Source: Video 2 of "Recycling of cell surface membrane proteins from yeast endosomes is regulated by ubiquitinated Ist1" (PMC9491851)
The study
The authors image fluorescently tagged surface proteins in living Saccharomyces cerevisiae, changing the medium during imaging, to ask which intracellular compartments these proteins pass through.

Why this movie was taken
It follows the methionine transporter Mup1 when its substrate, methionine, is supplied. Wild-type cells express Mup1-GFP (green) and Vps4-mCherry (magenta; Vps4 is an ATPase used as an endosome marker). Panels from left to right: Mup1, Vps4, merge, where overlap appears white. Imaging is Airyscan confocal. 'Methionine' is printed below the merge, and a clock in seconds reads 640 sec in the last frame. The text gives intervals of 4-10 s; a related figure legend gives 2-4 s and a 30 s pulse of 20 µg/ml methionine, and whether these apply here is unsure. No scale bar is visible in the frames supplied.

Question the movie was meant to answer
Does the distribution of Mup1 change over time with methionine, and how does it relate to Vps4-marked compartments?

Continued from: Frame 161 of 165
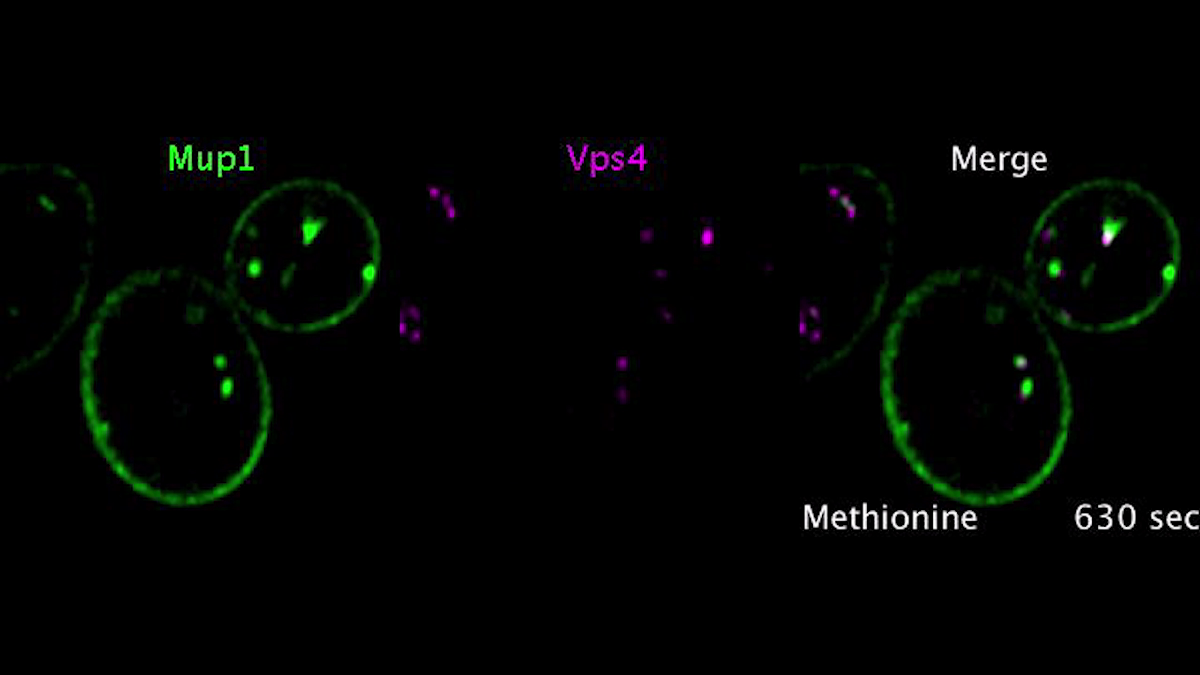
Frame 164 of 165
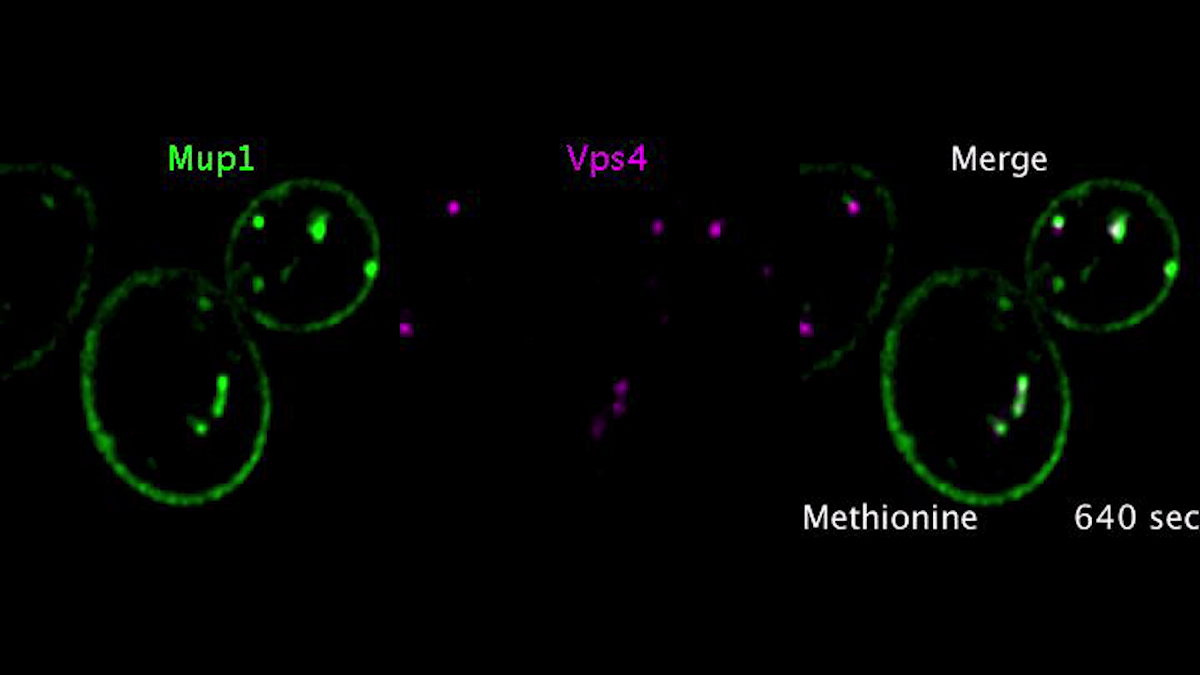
By 640 seconds, much of the internalised Mup1 visible here is in or against Vps4-bearing endosomes, which still seem to dock and rearrange rather than clearly fuse. Beneath the mother's side membrane, the two separate Mup1 spots give way to a continuous rod with two Vps4 puncta along it, which fits two endosomes end to end. A third Mup1 spot beside the rod also adjoins Vps4. One elongated, dividing endosome remains possible, so my "docked and parted" reading is only one option.

In the bud, the wedge rounds up and Vps4 overlaps its body instead of one tip. A faint Mup1 spot with Vps4 beside it is replaced by a bright, partly overlapping one, while the bright spot near the neck gives way to a dim one largely lacking Vps4; movement could explain both. Mup1-labelled membrane still bridges the neck, so mother and bud may be separating, unless drift of the plane has exposed it.

Over the last minute the interior holds roughly a fifth of the Mup1 in the mother's section and over a third in the bud's, against 1-2% at 50-100 seconds. Mup1 thus appears in Vps4 endosomes within minutes, but passage through an earlier compartment is not settled. Substantial Mup1 remains at the plasma membrane and no vacuolar signal is evident, so return to the surface and degradation both remain open.

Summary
Mup1 imports methionine across the yeast plasma membrane. Other work shows that transport marks Mup1 for removal: Art1 and Rsp5 ubiquitinate it and endocytosis internalises it. At endosomes, ESCRTs with Vps4 can sort it for vacuolar degradation, but yeast can also recycle surface proteins from endosomes (PMC8617818).

At baseline, Mup1 outlined the mother, the bud and a neighbour, while mobile Vps4 endosomes carried no detectable cargo. This held in the cell interiors until about two minutes, when a faint Mup1 spot met a mother Vps4 punctum. Mup1 also rose at a Vps4-marked site on the bud's rim between 170 and 230 seconds. The fraction of inner Vps4 puncta with Mup1 then climbed: none of 53 at 50-130 seconds, about 40% at 230-310, 80% at 410-490 and 90% at 500-640. By the last minute the interior held about a fifth of the Mup1 in the mother's section and over a third in the bud's.

The mother's rim signal fell by roughly a third after 50-100 seconds, and the bud's by a fifth. Bleaching and slow focal drift may contribute, but cannot produce the internal gain. No Mup1-filled vacuole appeared, so degradation was not seen.

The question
Yes, for distribution: Mup1 goes from surface only (frame 1) to surface plus internal structures (frames 61, 126, 149 and 164), although no methionine-free control is shown. The relation to Vps4 is clear: around two-thirds of distinct internal Mup1 spots have Vps4 on or beside them across the movie, well above the chance overlap found when the Vps4 pattern is rotated. What grows is the share of Vps4 endosomes that carry Mup1, so much internalised Mup1 reaches them within minutes.

The route is not settled. In one model, the yeast trans-Golgi receives endocytic vesicles first (PMC7465790). In the study's Sec7 movie, fewer than a tenth of Mup1 spots touch the Sec7-marked Golgi, which argues against a long stay there, although Sec7 fades and a brief visit could be missed. Vps4-free spots could be earlier compartments, or endosomes between rounds of Vps4 recruitment. Overlap does not prove sorting into internal vesicles. In the study's long-interval Vps4 movie, internal Mup1 is seen at 6 minutes but is sparse by 34-58 minutes with a bright surface, which fits recycling, though degradation plus new synthesis is not excluded.

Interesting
1. A site on the bud's rim is the nearest thing to watching delivery. Vps4 was there from about 90 seconds with ordinary membrane Mup1. Mup1 rose from 170, reached nearly three times the surrounding rim by 250, and then moved along the rim with Vps4 until 640. It is probably an endosome held at the membrane and loaded in place; a membrane domain is less likely. Test with eisosome (Pil1) and membrane-contact markers, plus fast z-stacks.

2. The neck lacked continuous Mup1 membrane from 50 to 390 seconds, gathered Mup1 patches, and was bridged from roughly 430 seconds onward. Mother and bud may be dividing while they endocytose. Confidence is low, because the plane drifts and the first frame also showed a line there. Test with a septin or myosin ring marker.

3. Mup1 endosomes form rods and multi-lobed clusters that rearrange within 10 seconds. This suggests docking more than lasting fusion; confidence is low to moderate. Vps4 sits on average slightly to one side of Mup1, so small offsets are weak evidence for subdomains. The neighbour's Vps4 endosomes hold little Mup1, so loading also differs between cells. Test with simultaneous two-colour volumes in many cells and mutants blocking endosome tethering.

